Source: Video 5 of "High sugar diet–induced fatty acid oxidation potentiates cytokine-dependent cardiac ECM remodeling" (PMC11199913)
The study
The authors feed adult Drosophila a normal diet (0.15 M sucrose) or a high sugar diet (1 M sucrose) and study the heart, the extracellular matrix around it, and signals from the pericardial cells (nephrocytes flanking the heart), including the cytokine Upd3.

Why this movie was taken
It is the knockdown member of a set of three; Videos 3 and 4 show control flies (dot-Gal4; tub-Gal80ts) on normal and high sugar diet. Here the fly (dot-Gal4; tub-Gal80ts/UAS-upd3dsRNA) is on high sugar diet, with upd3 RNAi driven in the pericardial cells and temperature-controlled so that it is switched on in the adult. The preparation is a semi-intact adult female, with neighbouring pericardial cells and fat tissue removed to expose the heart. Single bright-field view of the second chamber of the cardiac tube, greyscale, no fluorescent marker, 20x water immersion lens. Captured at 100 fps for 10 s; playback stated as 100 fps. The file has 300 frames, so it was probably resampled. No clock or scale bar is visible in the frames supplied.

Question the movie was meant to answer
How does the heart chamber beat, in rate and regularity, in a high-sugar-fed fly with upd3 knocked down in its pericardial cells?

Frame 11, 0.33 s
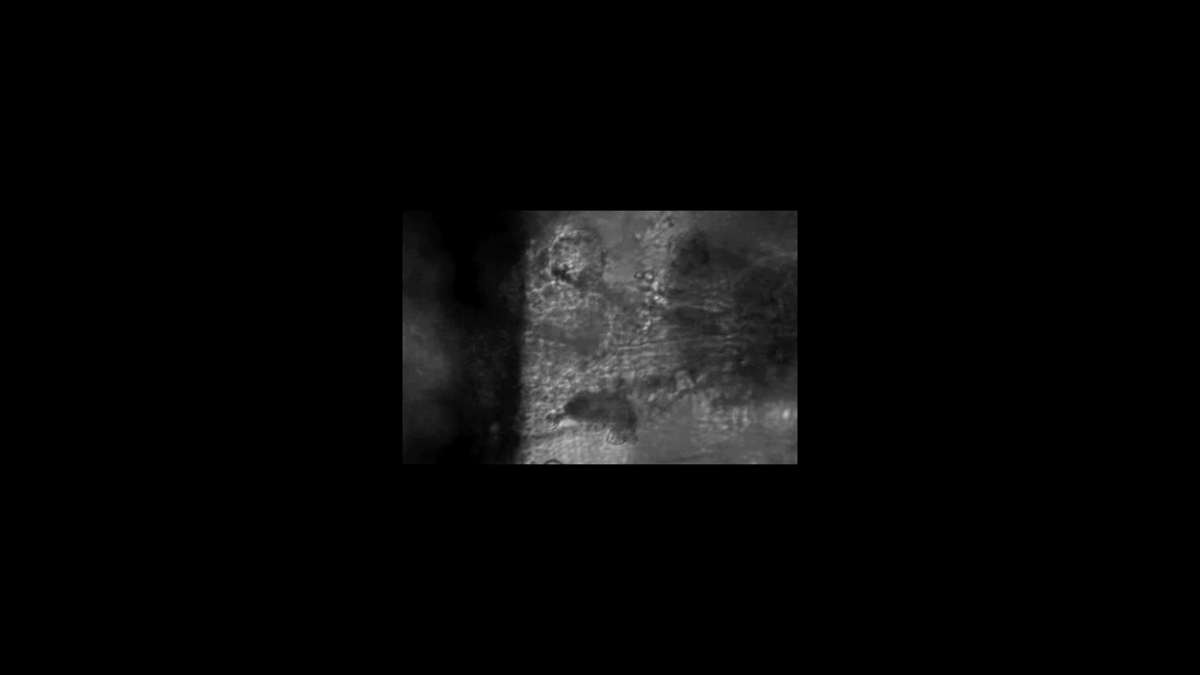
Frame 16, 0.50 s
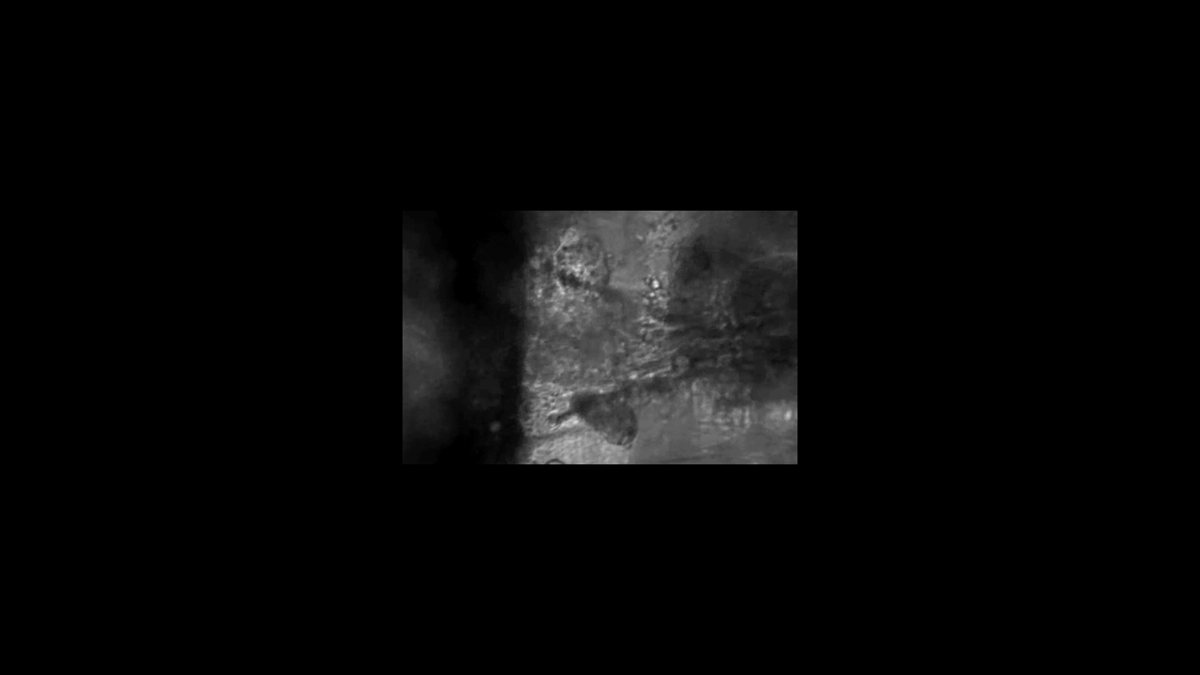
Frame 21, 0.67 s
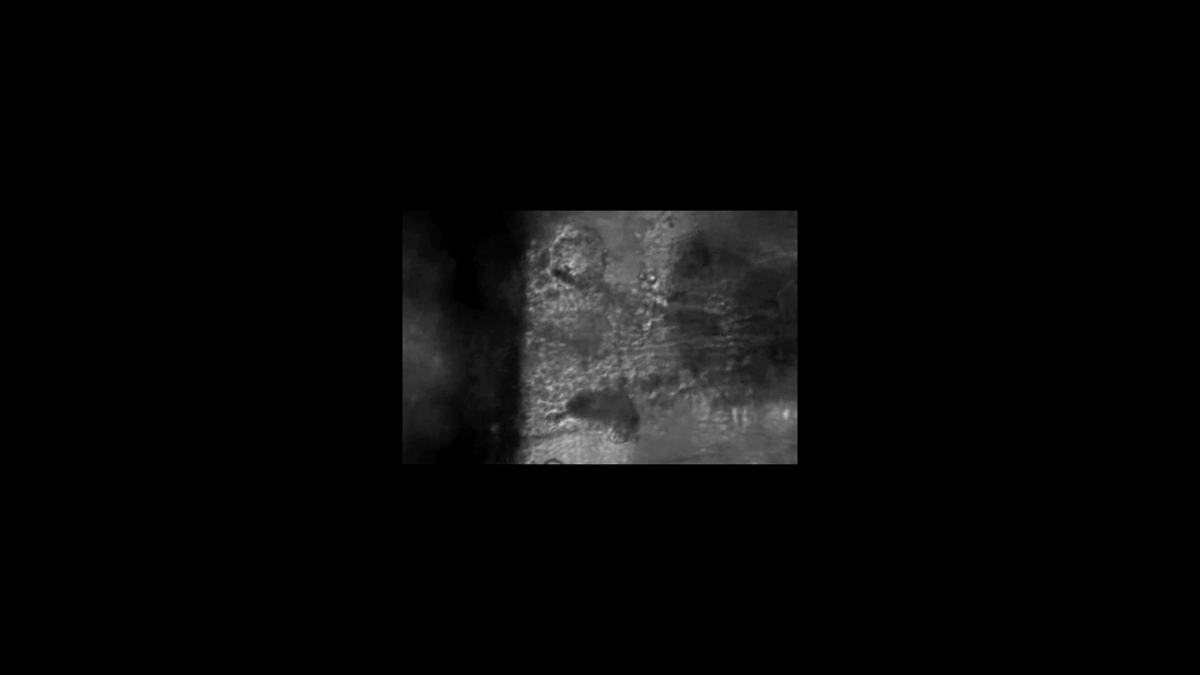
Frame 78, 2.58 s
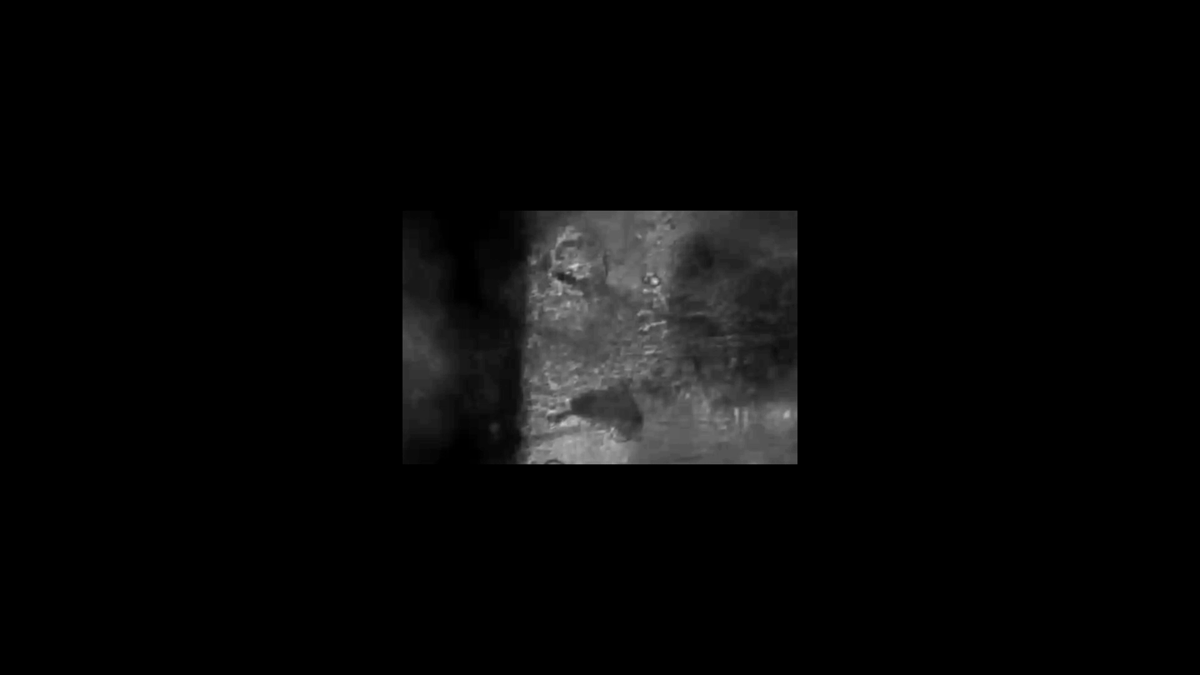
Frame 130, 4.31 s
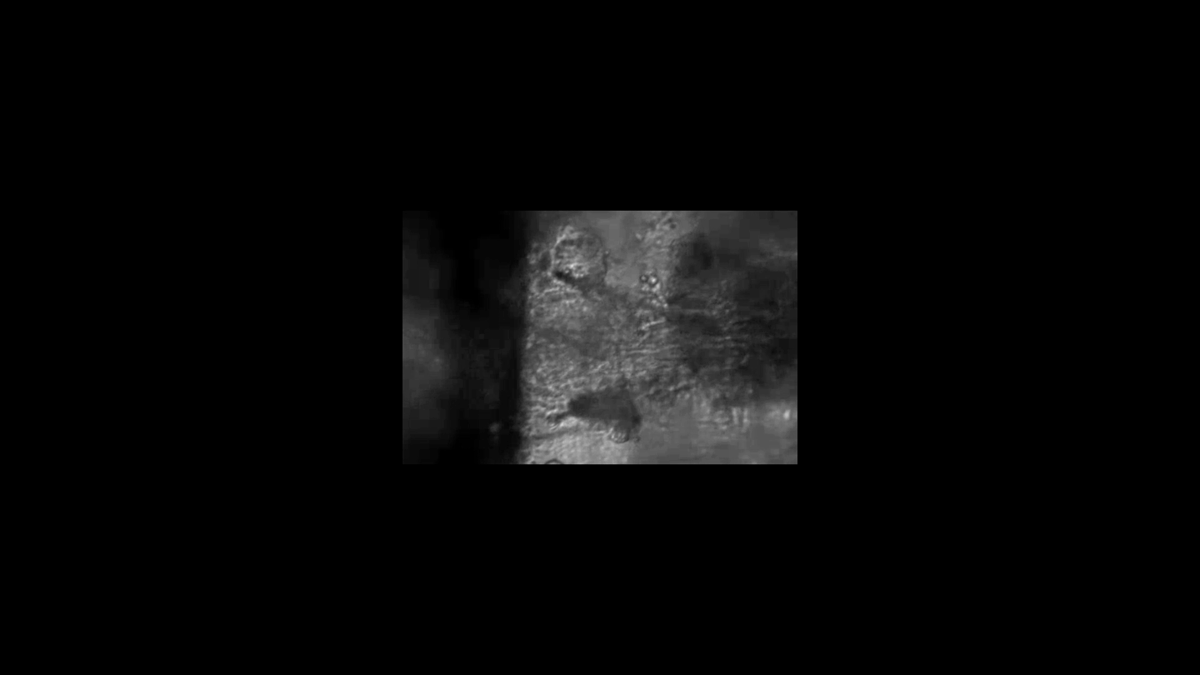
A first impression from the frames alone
A single early beat interrupts relaxation, and the next interval is near-ordinary, as if the pacemaker was reset. Seen: release from the beat near 2.40 s is incomplete when the chamber contracts again near 2.76 s. In the kymograph the recoil curve is cut off before it reaches its diastolic plateau. The coupling interval is about 0.36 s and the next is about 0.73 s. Together they make about 1.09 s, well short of two ordinary cycles (about 1.3 s), so there is no full compensatory pause. Inference: the early impulse probably reached and reset the dominant pacemaker, or arose in it. A focus elsewhere that never invaded the pacemaker would more likely leave the original schedule intact. An afterdepolarisation that then reset the pacemaker also fits. Triggering during late relaxation would suit calcium that has not fully cleared, but calcium is not visible. It is one event in one fly, so it says little about upd3 by itself.

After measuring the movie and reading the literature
One early heartbeat restarts the fly heart's rhythm
In this one high-sugar fly with upd3 knocked down, 1 of 15 recorded heartbeats comes about 0.3 s too soon and the next follows after a roughly normal, slightly long wait, as if the rhythm restarted; early beats also occur in two movies of high-sugar flies without the knockdown.

First, the limits. There is one early beat among 15, in one fly. Pacemaker reset and origin need many early beats, the whole heart in view, and voltage or calcium; none is available, nor is the raw 100 fps file.

The beat itself is real. The second chamber contracts at 2.40 s, again at 2.76 s and next at 3.48 s. Coupling is 0.359 s where the 12 other intervals are 0.610-0.714 s. The contraction is full size. It begins with the last 12% of relaxation missing; up to about 90 ms after release, relaxation is close to that of ordinary beats, so nothing suggests slow relaxation. The smooth turn from an unrelaxed level argues against dropped frames.

The following wait is 0.723 s. The pair spans 1.08 s, 0.23 s short of two cycles, so there is no full compensatory pause. But this wait is the longest ordinary-type interval of 13, so 'near-ordinary' should read 'slightly prolonged'.

Across movies, all five early beats with a recorded return (one here, two in V4, two in V2) lack a full pause. Only three of the five returns are near the usual interval; the two in V2 are about 0.72 of it. Reset to one fixed interval is therefore not general.

Does the missing pause reveal origin? No. Here the early beat crosses the chamber in the same direction as the other 14. In V4, three of three early beats cross the opposite way, and the two with recorded returns also lack a full pause. I tested whether leftover relaxation creates these directions by subtracting each region's own relaxation tail: the signs hold (9.1 ms per 100 px, 95% range 2.5-16.8, here; -5.9 to -8.5 in V4). V2's direction is unresolved. Direction, rather than the pause, favours an impulse from the usual leading side in this fly; re-firing of that leader, for example by an afterdepolarisation, remains possible and unseen.

Upd3 is untested. Separate early beats occur in two unmodified high-sugar flies (V2, V4), and doublets in two more high-sugar movies (V7, V8); V3 on normal diet is regular. The paper reports arrhythmia and its rescue as an index (Figs 2K, 7J). Its printed knockdown M-mode looks even, whereas Video 5 shows the pair.

Ectopic beats in or just after relaxation are already counted in fly hearts (PMC4087024). What remains is a timed return and direction for one event: a new example of a known kind.

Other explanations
(1) Afterdepolarisation or re-firing at the leading end, then reset (about 30%). For: coupling falls at the end of relaxation; fused doublets in other high-sugar movies (V7, V8, and one in V4); two-peaked action potentials attributed to afterdepolarisations in K-channel mutant fly hearts. Against: one event, no voltage or calcium seen. The movie cannot separate it from the best explanation. (2) Focus at the far end, as in V4 (about 8%): measured direction is against it. (3) Nerve or mechanical trigger (about 11%): nothing seen, not excluded; a patch chosen as static gave up to 1.5 px registration shift over frames 66-111, not resolved further. (4) Dropped frames or video artefact (about 1%): checks argue against; the raw file was not available. (5) Ordinary interval variability: 0.359 s is about 9 SD below the other intervals; rejected. (6) An effect of upd3 knockdown: untested, since there is one knockdown movie; the two unmodified high-sugar flies with separate early beats show at least as many (2 in V2, 3 in V4).

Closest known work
Nearest: PMC4087024 (passages opened). Adult fly hearts imaged with GCaMP3; ectopic beats, defined as events during or immediately after relaxation, are counted and rise with age. Same event class; differs in age rather than diet, and the passages read give no return interval, reset or direction. Left as new: one timed return and direction in a high-sugar fly, with a contrasting direction in Video 4. PMC5459509 (passages opened): sei/KCNQ mutants, two-peaked action potentials likely triggered by early afterdepolarisations, and bursts; a mechanism for doublets, not this diet. PMC3542070 (passages opened): 1 M sucrose raises the arrhythmia index; same diet, no single-beat timing in passages read. PMC12965717 (passages opened): high-fat diet; cites alternating retrograde and anterograde beats in flies. PMC13542457 (passages opened): mosquito Pericardin affects contraction direction in infected animals only. PMC12900431 (search opening only): phase resetting in human stem-cell heart cells under stimulation.

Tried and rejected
Correction to my first version: V7 is a high-sugar movie (not normal diet), so every irregular movie I measured is high sugar; and V2's direction, which I had called ordinary, is unresolved. Rejected: dropped frames. Slow relaxation of the preceding beat: not seen, so no support for uncleared calcium, which is not visible anyway. Slower travel of the early beat: fixed-threshold timing gave 12.9 ms/100 px, the largest slope, but the centroid gave 8.6; treated as baseline bias. The direction of relaxation is inconsistent between beats in the main movie (-8.6 to +1.1) and was not used. V4's ordinary slopes sometimes approach zero (-1.7 to 6.7), so its 'ordinary' direction is less constant than in V5. Larger beat after the early one: none (0.96). Long systole lengthens the next diastole: r 0.82 in V8 but -0.32 in main; not general. V2's short returns: its early pairs are brief contractions (0.16-0.19 s against about 0.30 s), so its usual long contractions may be fused doublets; untested.

